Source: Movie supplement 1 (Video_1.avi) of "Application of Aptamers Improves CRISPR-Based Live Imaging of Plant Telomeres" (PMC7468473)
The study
The authors build three-part imaging constructs for plants: a dead Cas9 (dCas9), a guide RNA carrying RNA aptamers (MS2 or PP7), and a fluorescent coat protein that binds the aptamers. They test them on telomere repeats, mainly in transiently transformed Nicotiana benthamiana leaves.

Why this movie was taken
To try the aptamer-based reporter together with a fluorescently tagged protein in the same living nucleus. N. benthamiana leaf cells co-express dCas9:2xMS2:mRuby (red), with a guide RNA designed against the Arabidopsis-type telomere repeat, and TRB1 (telomeric repeat binding protein 1) fused to GFP (green). Three stacked panels show the same field: red on top, green in the middle, merge at the bottom. Live imaging was by confocal microscopy with a 40x water objective. The printed clock runs from 0 to 15 min over 16 frames, so about 1 min per frame. Scale bar 5 µm.

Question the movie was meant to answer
How are the red and green signals distributed in the nucleus relative to each other, and what happens to them over time?

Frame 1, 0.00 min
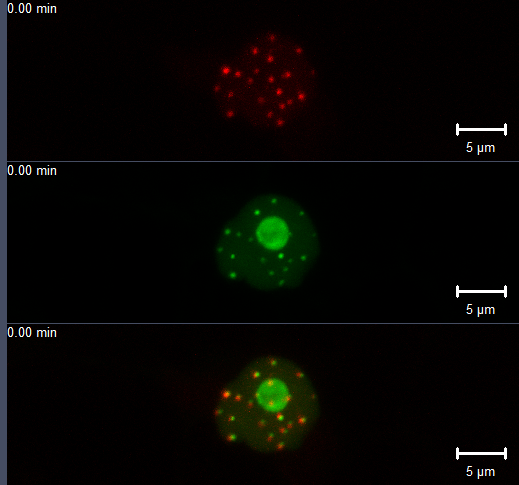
This is an interphase nucleus of a living N. benthamiana leaf cell, whose chromosome ends are marked in two independent ways. dCas9 cannot cut DNA. Its guide RNA pairs with the telomere repeat and carries MS2 aptamers that recruit mRuby-tagged coat protein, so the array of repeats at each telomere gathers enough fluorophore to stand out. TRB1-GFP needs no guide: TRB proteins are known to bind telomeric DNA through a Myb-like domain, and in other plant cells they also accumulate in the nucleolus. The movie tests whether both reporters mark the same loci and whether those loci move together.

At the start, both reporters are already bound. Roughly twenty mRuby foci are scattered through the nucleus, and most have a TRB1 partner. The pairs are displaced in nearly the same direction, which suggests channel misalignment or movement between scans rather than separate binding sites. TRB1 also fills the nucleolus and, weakly, the nucleoplasm; mRuby shows no matching nucleolar pool, but several of its foci lie at or over the nucleolus, where bright TRB1 would hide a partner. N. benthamiana has 38 chromosomes, hence at least 76 ends, so this optical plane probably misses many telomeres, and some foci may be clusters.

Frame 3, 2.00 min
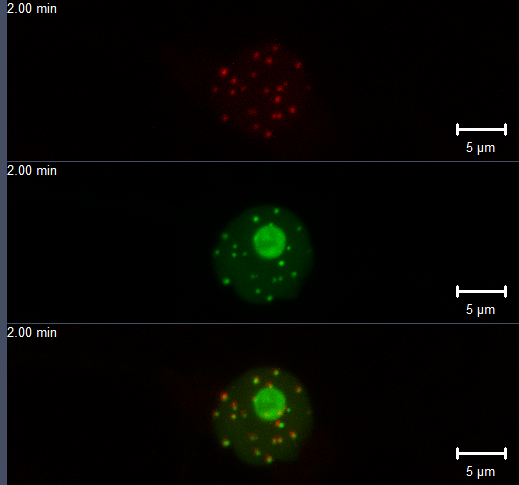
The nucleus is being shifted and turned as a unit, and single telomeres also shift inside it. Over two minutes it travels about 1.2 µm and rotates by nearly 9°, carrying the nucleolus and most foci along; one indentation in its outline persists and a second appears. Faint extranuclear signal in the mRuby channel, probably chloroplast autofluorescence, moves less than the nucleus, so stage drift is not the whole cause. The force probably comes from cytoplasmic streaming or the cytoskeleton; in Arabidopsis, myosin XI-i moves nuclei along actin.

Two telomeres to one side of the nucleolus close from about 2.3 to 0.9 µm, more than rigid rotation allows, and both reporters show it, as expected if both mark the same chromatin. A TRB1 focus now emerges at the nucleolar rim beside an mRuby focus that earlier lay over the nucleolus, supporting the hidden-partner idea. The mRuby–TRB1 offset has changed direction, favouring movement between scans over fixed misalignment. The mRuby foci and nucleoplasm have dimmed while TRB1 has not, so bleaching is likelier than defocus.

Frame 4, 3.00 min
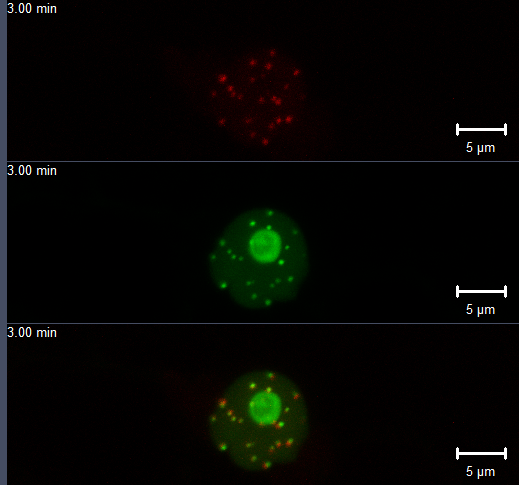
Single telomeres are rearranging inside a nucleus that has moved only modestly, about 0.5 µm with a few degrees of turn. Beside the nucleolus, three neighbouring telomeres draw into an evenly spaced row, with gaps shrinking from roughly 1 to 0.7 µm, while a pair on the far side spreads apart. Both reporters follow these changes, so chromatin is being repositioned. A bright telomere also shifts about 0.7 µm along the nucleolar periphery, further than the whole-nucleus turn explains. Thermal jostling of tethered chromatin could do this, as could nuclear deformation or tilt.

The mRuby–TRB1 offsets now curl around the nucleus, pointing in opposite directions on opposite sides. Separate binding sites or fixed misalignment would not do that; the nucleus turning between channel scans would. The rim telomere has moved clear of the nucleolus and its signals largely coincide. Another mRuby focus on the rim now has a faint TRB1 partner, further supporting masking by nucleolar TRB1.

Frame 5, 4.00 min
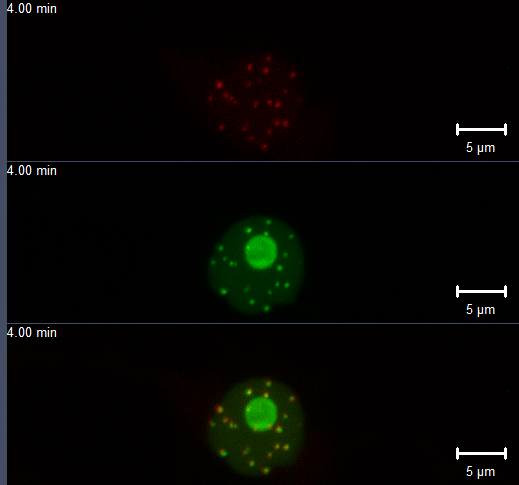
Single telomeres keep shuffling locally while the nucleus is now carried about 0.7 µm almost without turning. Nearly all foci share that travel, but the faint extranuclear bodies in the mRuby channel, probably chloroplasts, shift only about 0.2 µm, so tissue drift explains little of it. The nucleus is mostly moving within its cell, pushed or pulled by something these reporters do not show.

Relative to this common motion, one telomere on the side away from the nucleolus moves toward one neighbour (about 1.3 to 0.9 µm in TRB1) and away from another. Both reporters show these changes, which points to movement of the chromosome end itself. The evenly spaced row beside the nucleolus has not lasted: TRB1 shows two members closing to about 0.4 µm, and mRuby shows the same approach more weakly. Such submicron steps suit constrained chromatin motion, but slight tilt could contribute.

The mRuby–TRB1 offsets are slightly smaller and curl less around the nucleus, as expected if turning between scans caused that pattern. The TRB1 focus on the nucleolar rim persists with its mRuby partner, further supporting masking.

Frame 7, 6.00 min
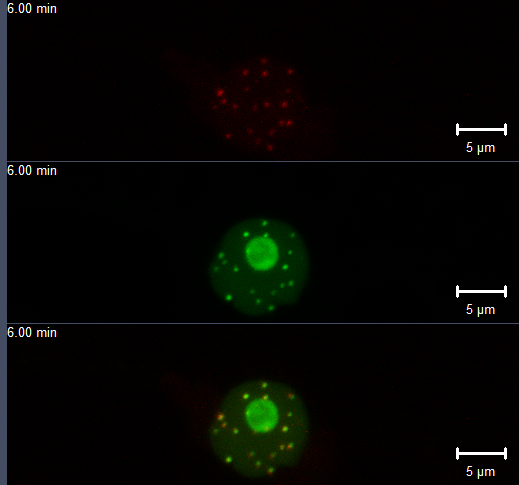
The nucleus turns back, opposite to its first turn, then nearly stops, while individual telomeres keep moving. It rotates about 5–6° in the first minute, with telomeres on opposite sides moving in opposite directions, and turns 2° or less in the second. Uneven cytoskeletal pulling or streaming is a plausible cause; drift alone would not rotate it. The nucleus is rocking, not rolling steadily one way.

During the pause, two telomeres near the nuclear edge close from about 1.3 to 0.8 µm in TRB1, and mRuby also shows them approaching. In-plane rotation cannot explain this, which strengthens the case for local chromatin motion, though tilt remains possible. The close TRB1 pair beside the nucleolus first separates to about 0.6 µm and reorients, then appears as one focus: the two telomeres may have met, or one may have left the optical plane.

With turning nearly stopped, most mRuby and TRB1 foci almost coincide, again favouring motion between scans as the source of the earlier offsets.

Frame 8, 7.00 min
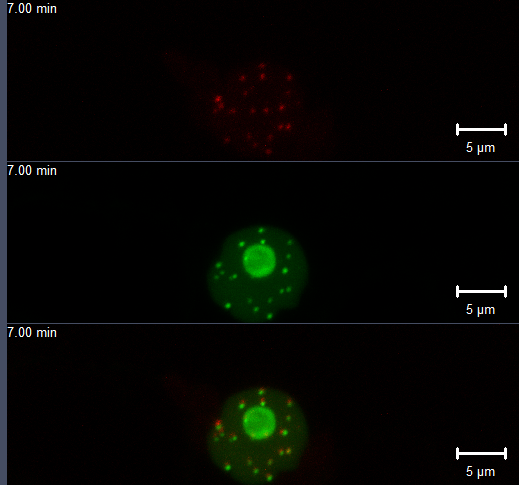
The nucleus starts moving again, travelling about 0.8 µm with the nucleolus-bearing side trailing, and turning by only about 2°. Nearly all telomeres share the travel, but the faint extranuclear bodies, probably chloroplasts, shift only about 0.2 µm. The nucleus is therefore moving within its cell, which suits cytoskeletal pull or streaming better than tissue drift; by now it has moved far enough to reach the edge of the imaged field.

As motion resumes, so do the mRuby–TRB1 offsets: most mRuby foci lag behind their TRB1 partners, by up to about 0.5 µm on the side that moves furthest, and hardly at all for a pair on the slower side. This is what a moving nucleus would give if mRuby were recorded first, and it again argues against separate binding sites.

Chromatin also rearranges inside. Two telomeres near the nuclear edge close from about 1.1 to 0.8 µm in both reporters, while another, on the opposite side, draws away from its neighbour. The single TRB1 focus beside the nucleolus again resolves into two, about 0.4 µm apart, so the earlier merger was probably a passing encounter or a brief loss of one telomere from the optical plane, not lasting fusion.

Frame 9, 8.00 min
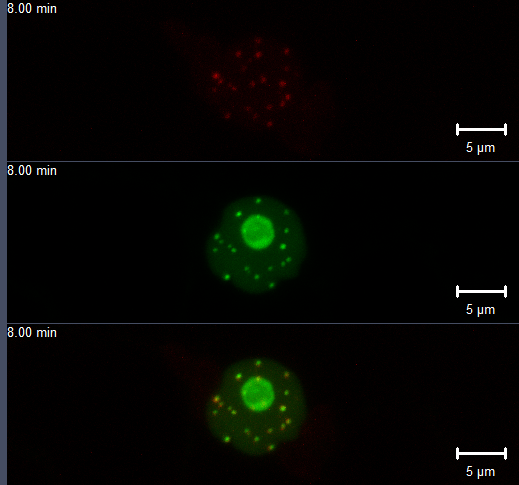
The nucleus, its nucleolus and the faint extranuclear bodies in the mRuby channel, probably chloroplasts, all shift about 3 µm together, with at most 2–3° of turn. The jump undoes nearly all the travel of the first seven minutes, after which the nucleus had reached the edge of the field, so it is probably recentring by the operator and says nothing about nuclear transport. mRuby–TRB1 offsets are nonetheless small, so most of the jump fell between scans. The slight remaining offset, where visible, has reversed with the motion, as sequential recording predicts.

Inside, chromatin rearranges independently. One telomere moves about 0.4 µm from just outside the nucleolus onto its rim; both reporters show it leaving its outer neighbour (TRB1 gap about 1.2 to 1.6 µm). Its TRB1 focus now almost merges with nucleolar TRB1 while mRuby still marks it: the clearest support yet for masking. A pair near a nuclear indentation keeps its TRB1 spacing but swings by over 20°, and the close pair beside the nucleolus widens to about 0.6 µm, supporting a passing encounter; tilt may contribute.

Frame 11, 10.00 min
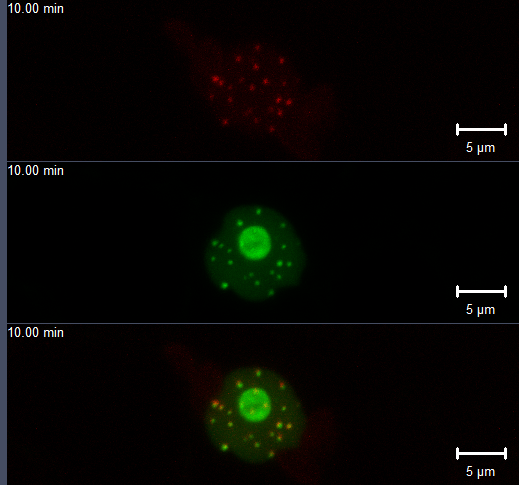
The nucleus moves within its cell again. It shifts only about 0.3 µm in the first minute, then nearly 1 µm in the second, while the faint extranuclear bodies in the mRuby channel, probably chloroplasts, stay nearly in place. Cytoskeletal pulling or streaming therefore fits better than tissue drift. Most mRuby foci again lag slightly behind TRB1, as sequential scanning predicts.

Telomeres travel unequally, so chromatin is rearranging, the nucleus is rolling, or both. On one flank, the brightest telomere approaches a neighbour (TRB1 gap about 1.4 to 0.9 µm), then stays at that distance, while that neighbour separates from another (0.7 to 1.6 µm). mRuby confirms these trends. The formerly close pair beside the nucleolus widens steadily to about 1.2 µm in both reporters, further evidence against lasting fusion.

Three mRuby foci now overlie the nucleolus, including the former rim telomere, whose TRB1 focus has blended into nucleolar signal, as masking predicts. mRuby looks brighter again, but the nucleoplasm and even the empty background brighten by the same 40% or so in one step, so this is probably a changed detection setting, not more dCas9 at telomeres.

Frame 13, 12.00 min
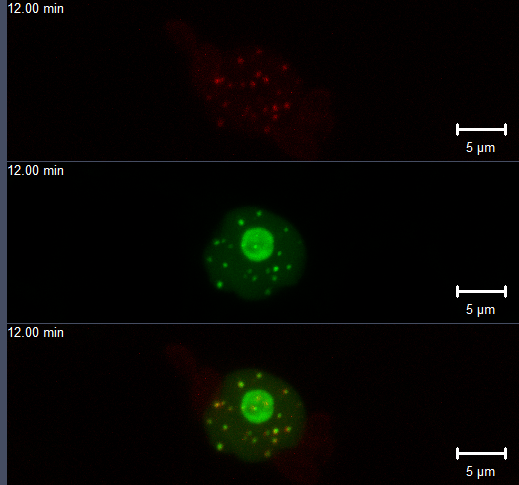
Telomeres keep rearranging while the nucleus barely travels. It moves less than 0.5 µm one way and then mostly back, as the extranuclear bodies, probably chloroplasts, stay almost put. It also turns by roughly 3–5°, so forces within the cell fit better than drift.

Beside the nucleolus, a pair of telomeres, probably the formerly close one, jumps from about 1.2 to 2.2 µm apart in the first minute and then holds near 2 µm. On one flank the brightest telomere leaves one neighbour and closes on another (1.3 to 0.7 µm in TRB1), then partly backs off. mRuby supports both trends. Fast, partly reversed steps suit constrained chromatin motion, though rolling may contribute.

Over the nucleolus, two mRuby foci close from about 1.8 to 0.9 µm. A third has a distinct TRB1 spot standing out against nucleolar TRB1, visible from 11 min, the most direct evidence yet that masked partners exist. These telomeres could lie above, below or inside the nucleolus. The mRuby–TRB1 offsets are mostly small again now that net movement is slight.

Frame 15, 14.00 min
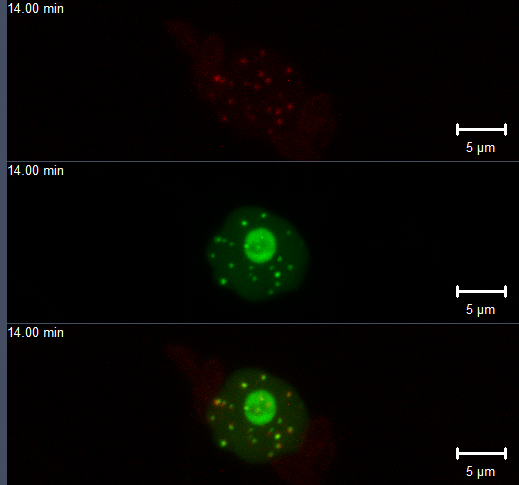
The nucleus again turns more than it travels. In the first minute it rotates by up to 5°, shifting its nucleolus only about 0.3 µm, then nearly stops and turns slightly back. The extranuclear bodies barely move, but one beside the nucleus becomes more distinct; it is probably a chloroplast, and nothing here reports what pushes the nucleus. At 13 min mRuby lags TRB1 by up to about 0.5 µm on the flank that moved most; by 14 min the offsets are smaller, again tracking motion.

Telomeres also rearrange locally. Near the brightest one, a neighbour swings around it at about 0.9 µm, far more than the nuclear turn, while another pair closes from about 1.5 to 1.1 µm in TRB1. On the opposite flank two telomeres nearly merge, then separate to about 0.6 µm. They have stayed within about 0.9 µm of each other since 6 min, in both reporters, so they look more like persistent neighbours than a passing encounter, though tilt could contribute.

At the nucleolar rim a TRB1 spot is clear near a weak mRuby focus. The pair has kept this rim position since the start, consistent with masking and perhaps with attachment there.

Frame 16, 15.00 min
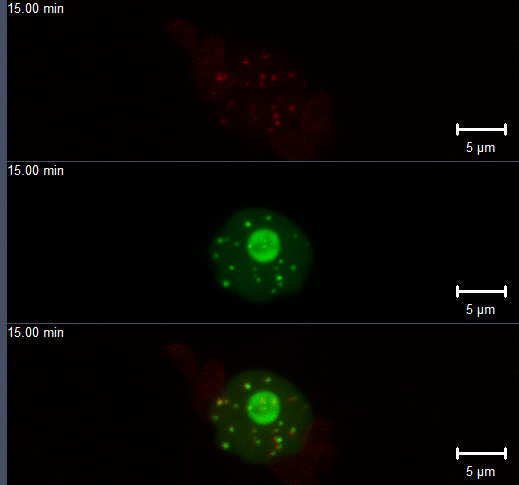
Telomeres are still rearranging as the movie ends, while the nucleus shifts only about 0.3 µm with a slight turn. The brightest telomere closes on a neighbour (about 1.0 to 0.65 µm in TRB1), and mRuby shows the same trend more weakly. mRuby again lags TRB1 by up to about 0.4 µm on the side that moved furthest.

Over the nucleolus, two mRuby foci each have a distinct TRB1 spot, and these pairs approach together (about 1.3 to 0.8 µm in mRuby, 1.05 to 0.55 in TRB1). This shared motion strongly supports masked telomeric TRB1, although their depth remains unknown.

The signal outside the nucleus in the mRuby channel now resolves into rounded, nearly stationary lobes a few micrometres across. They have brightened relative to background while mRuby faded, so they are not mRuby; chloroplast autofluorescence fits best. Chloroplasts are known to sit beside nuclei in N. benthamiana leaf cells (PMC5815851).

Across 15 minutes, both reporters mostly follow the same telomeres, which move in small, often reversed steps, while TRB1 alone is also enriched in the nucleolus.

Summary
In this interphase leaf nucleus, two independent reporters mark chromosome ends. Guide-directed dCas9 gathers mRuby through MS2 aptamers, and TRB1-GFP is known from other work to bind telomeric DNA itself. At 0 min roughly twenty-five mRuby foci were already present, most with TRB1 partners, and the number barely changed; TRB1 also filled the nucleolus and weakly the nucleoplasm. The nucleus moved about 3 µm within its cell by 7 min, past nearly stationary bodies that are probably chloroplasts, and rocked: nearly 9° one way by 2 min, 5–6° back at 4–5 min, then forward again after 9 min. What pushed it is not shown. The 3 µm jump at 8 min carried everything in the field and was probably recentring. Meanwhile telomeres changed spacing by mostly submicron steps, often reversed. One pair beside the nucleolus closed from about 2.5 to 0.4 µm by 4 min and was probably about 2.4 µm apart at the end, but another near the nuclear edge stayed within about 0.9 µm from 6 min on. This suits constrained chromatin motion, as tracked before in this species, where telomere distances changed by up to 2 µm in 30 min without active clustering (PMC5599988); rolling or tilt may contribute. A companion movie with CFP-H2B instead of TRB1-GFP shows similar shuffling and turning, so neither needs TRB1-GFP. mRuby faded steadily while TRB1 did not, as bleaching would give; its rise at 10 min also lifted the empty background and was probably a detection change.

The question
Both reporters mark mostly the same telomeric foci, and paired foci move together throughout: after the common nuclear motion is removed, their minute-by-minute steps still correlate. TRB1 alone is also enriched in the nucleolus. The movie answers this clearly outside the nucleolus: near-coincidence at 6 and 12 min, when motion was slight, and shared rearrangements at 2, 8 and 10 min show it best. mRuby–TRB1 offsets grew when the nucleus moved, as sequential scanning predicts. Over the nucleolus the answer is partial, because TRB1 hides partners; distinct TRB1 spots from 11 to 15 min support pairing there. Completeness remains unknown: far fewer foci than the at least 76 expected ends are seen, through clustering, a limited depth or both; some foci are weak in one channel, and no non-targeting guide is shown.

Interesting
First, several telomeres lie over the nucleolus or its rim, and one keeps its rim position, in both reporters, for all 15 min. They could be anchored there, or merely lie above or below it. Arabidopsis telomeres cluster at the nucleolus, but tobacco telomeres are dispersed (PMC10167121), so general clustering is not expected. Presence is fairly certain, depth is not. Fast z-stacks with a nucleolar marker would decide.

Second, mRuby and TRB1 brightness do not clearly scale together across telomeres: the brightest mRuby focus at 0 min is not the brightest TRB1 focus, and some strong TRB1 foci are weak in mRuby at 12–15 min. Repeat accessibility, competition for DNA or end structure could differ between telomeres; earlier dCas9 imaging found TRB1 at about 88% of telomere signals (PMC5599988). Focus and bleaching confound this, so confidence is low. Volumetric ratios with TRB1 dose varied, plus telomere FISH, would test it.

Third, the nuclear outline changes without the nucleus changing size: one indentation is gone by 4–7 min and back by 10, while another lasts from 2 to 12 min. Forces on the envelope, perhaps from neighbouring chloroplasts, or a changed optical plane could explain it; confidence is low. Envelope and chlorophyll imaging in 3D, with actin or myosin inhibitors, would distinguish them.

